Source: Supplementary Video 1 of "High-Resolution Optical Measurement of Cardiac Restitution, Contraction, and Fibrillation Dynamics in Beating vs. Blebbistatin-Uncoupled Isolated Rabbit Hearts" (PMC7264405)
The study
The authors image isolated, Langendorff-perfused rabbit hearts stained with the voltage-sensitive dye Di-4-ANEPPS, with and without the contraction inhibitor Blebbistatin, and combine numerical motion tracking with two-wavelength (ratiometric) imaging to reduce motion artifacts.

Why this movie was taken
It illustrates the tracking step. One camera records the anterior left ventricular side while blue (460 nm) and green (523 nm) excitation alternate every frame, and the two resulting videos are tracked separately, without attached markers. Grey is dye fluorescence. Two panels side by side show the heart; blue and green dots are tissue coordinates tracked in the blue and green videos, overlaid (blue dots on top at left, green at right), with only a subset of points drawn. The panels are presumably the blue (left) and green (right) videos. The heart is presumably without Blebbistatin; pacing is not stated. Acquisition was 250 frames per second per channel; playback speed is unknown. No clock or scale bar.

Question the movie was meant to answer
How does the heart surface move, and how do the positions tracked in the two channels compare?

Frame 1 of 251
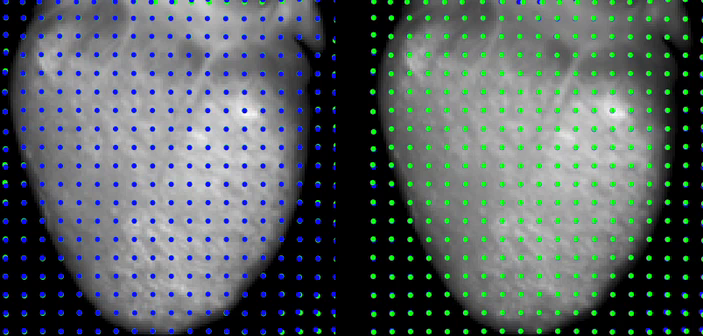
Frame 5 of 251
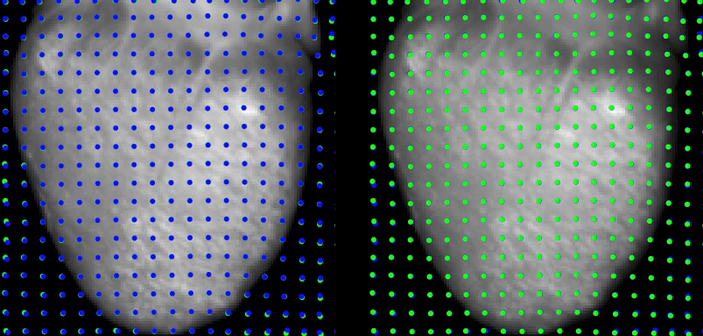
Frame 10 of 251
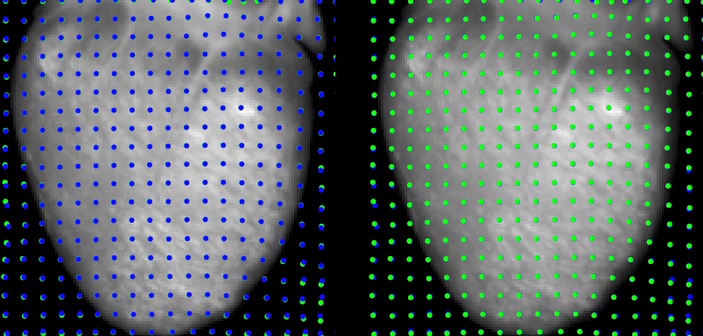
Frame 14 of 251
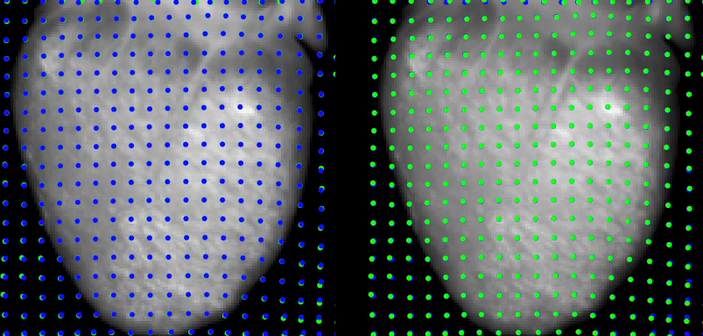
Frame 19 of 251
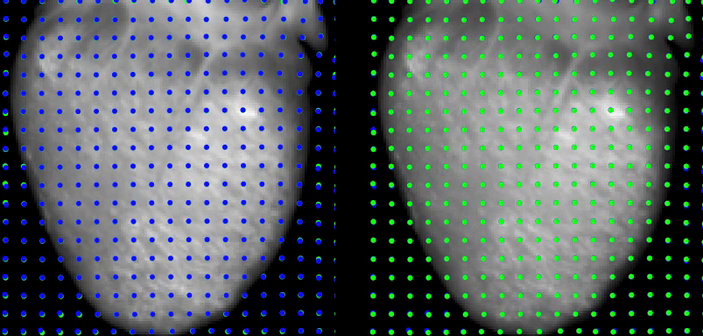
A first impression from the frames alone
The atrial lobe makes its largest outward swing on every second ventricular beat. Seen: large outward swings fall near frames 74, 111, 147, 184 and 220, with smaller swings between, while ventricular upstroke size and timing do not alternate. Near the end the lobe moves inward before the mid-lateral ventricular muscle shifts. Inference: simple dragging by the base should give one similar swing per beat. The lobe may therefore have its own contraction with 2:1 ventriculo-atrial block, or alternate in filling. If these are true atrial beats at a slower rate than the ventricle, the ventricle cannot be following the atria one to one, which would point to ventricular pacing or a ventricular tachycardia.

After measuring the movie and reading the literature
Atrial tissue may fire every second ventricular beat
In one movie of a rapidly beating rabbit heart, tissue at the atrial edge shows a voltage-like dip after 6 of 6 alternate ventricular beats and after 0 of 5 beats between, which suggests the atrium is excited only every second beat, though no atrial electrogram exists to prove it.

Limits come first. This is one heart and one movie, with no atrial electrogram, stimulus record or clock. A test that could have shown independent lobe motion came out against it: lagged motion of the whole ventricle predicts lobe position well (R2 0.86), although the adjacent base alone does not (0.03-0.54). Displacement cannot decide whether the lobe contracts by itself.

The observation itself holds. The lobe swings outward at frames 73, 110, 146, 182 and 219, each time further than on the beat between (5 of 5). Before frame 60 the pattern is absent. The ventricle fires 13 times, every 18.15 frames, without voltage alternation.

The stronger evidence is optical. I rebuilt the green/blue voltage ratio from the two panels after tracking and masking the dots. In tissue above the ventricle at upper right, the ratio falls 9-11 frames after 6 of 6 alternate ventricular beats (-0.5 to -1.3%) and rises after all others (5 of 5 after frame 55, 7 of 7 overall). The ventricle interior shows no such alternation. Subtracting the worst motion leak measured in moving ventricle leaves the separation complete. The ratio falls before the tissue brightens in blue in 5 of 5 band events, as voltage before contraction would.

Against this, much of the fall is blue rising while green fails to rise. An absolute green dip is clear only at site A2 (5 of 6 events, but 3 of 6 control beats too), order is inconsistent at A4 and A5, and the local blue leak is steeper than in ventricle. No dip follows beats 18 and 37, and a probable event near frame 15 leaves a 49-frame interval before the next.

From frame 64 the six events have a period of 36.37 frames, 2.00 ventricular cycles, at a constant 9-10 frame delay. If the movie shows every second frame, the ventricular cycle is 145 ms, on the paper's pacing grid. Together this favours 2:1 retrograde conduction from paced ventricles over a free sinus rhythm. Direction, pacing and atrial identity are inferred.

The paper reports half-rate motion above 8 Hz and suggests calcium alternans or resonance; atria are not analysed in what I read, and ten of its thirteen figures were opened. Half-rate area change is present in three of five ventricular regions, up to 52% of the beat-rate amplitude, so ventricular alternans may coexist, and I make only a weak suggestion that atria contribute.

Forward 2:1 nodal block at 150 ms is known in rabbit hearts. What remains is a probable retrograde instance of a known phenomenon.

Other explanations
1. Lobe passively carried by whole-heart motion that has a half-rate part. For: lagged ventricular motion predicts the lobe, R2 0.86; strain alone with lags 0.71, 0.78. Against: poor prediction from the adjacent base; poor transfer to frames before 55; localised ratio dip. About 12%.
2. Ventricular mechanical or calcium alternans. For: half-rate area change exceeds nearby non-harmonic bins over the whole ventricle (52% of the beat-rate amplitude), mid (29%) and apex (19%). Against: lateral wall 1% (but noisy), voltage does not alternate, and it does not explain the atrial ratio dip. Weak alternans may coexist; about 7% as the cause of the lobe pattern.
3. Independent sinus rhythm near 206/min, locked by chance. For: early 49-frame interval; plausible rate. Against: ratio 2.00 and delay constant within about one frame over six events. About 12% (this is within the 70% for own excitation).
4. 1:1 atrial activation with atrial alternans. Against: no small dip on the other beats (0 of 7). About 4%.
5. Ratio artefact from local brightening. For: green rarely falls absolutely; band leak slope steeper than ventricle. Against: worst ventricular leak does not remove the dip (6 of 6); ratio leads blue in 5 of 5 band events. About 15% (overlaps with 1 and 2).
6. Ventricular tachycardia instead of pacing: needs 4 ms/frame (13.7 Hz). Not excluded by the movie; the protocol favours pacing.

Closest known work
Nearest opened: PMC4070392 (keyword passages): isolated rabbit heart, RIGHT ATRIAL pacing, 2:1 AV block at 150 ms cycle in acidosis, seen in optical ventricular signals. Same 2:1 nodal limit near the same cycle; opposite direction, no atrial motion.
PMC10154624 (opened, keyword passages): rabbit optical mapping, 2:1 AV block at 150 ms pacing; anterograde.
PMC7264405 (source, opened): same method; half-rate motion reported only as heart motion; atria not analysed.
PMC6224482 and PMC13370694 (opened, keyword passages): tracking and ratiometry in contracting hearts; no atrial 2:1 result in the passages returned.
PMC7252649, PMC10884384 (not opened, search openings): patient reports of VA block or VA Wenckebach.
VA block in fast ventricular pacing is established knowledge. Left as new: only a probable instance of the retrograde form, read from motion and ratio in one contracting isolated heart. Searches: checks.

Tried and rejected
Repeated or spliced frames: no sign. Lobe-tip ratio as voltage: rejected, its 10-30% peaks follow blue edge motion. The 27-frame rhythm as atrial: rejected, no localised voltage match. Single-site fall detection at A2 and A4: irregular. My first claim that ventricular motion predicts little of the lobe: withdrawn after adding lags to whole-ventricle motion. My first claim that half-rate ventricular motion is mainly shared shift, based on the lateral wall alone: withdrawn; other regions show half-rate area change. Green-dips-first at A2 as decisive: withdrawn; 3 of 6 control beats also dip. Video 2 as control: uninformative.

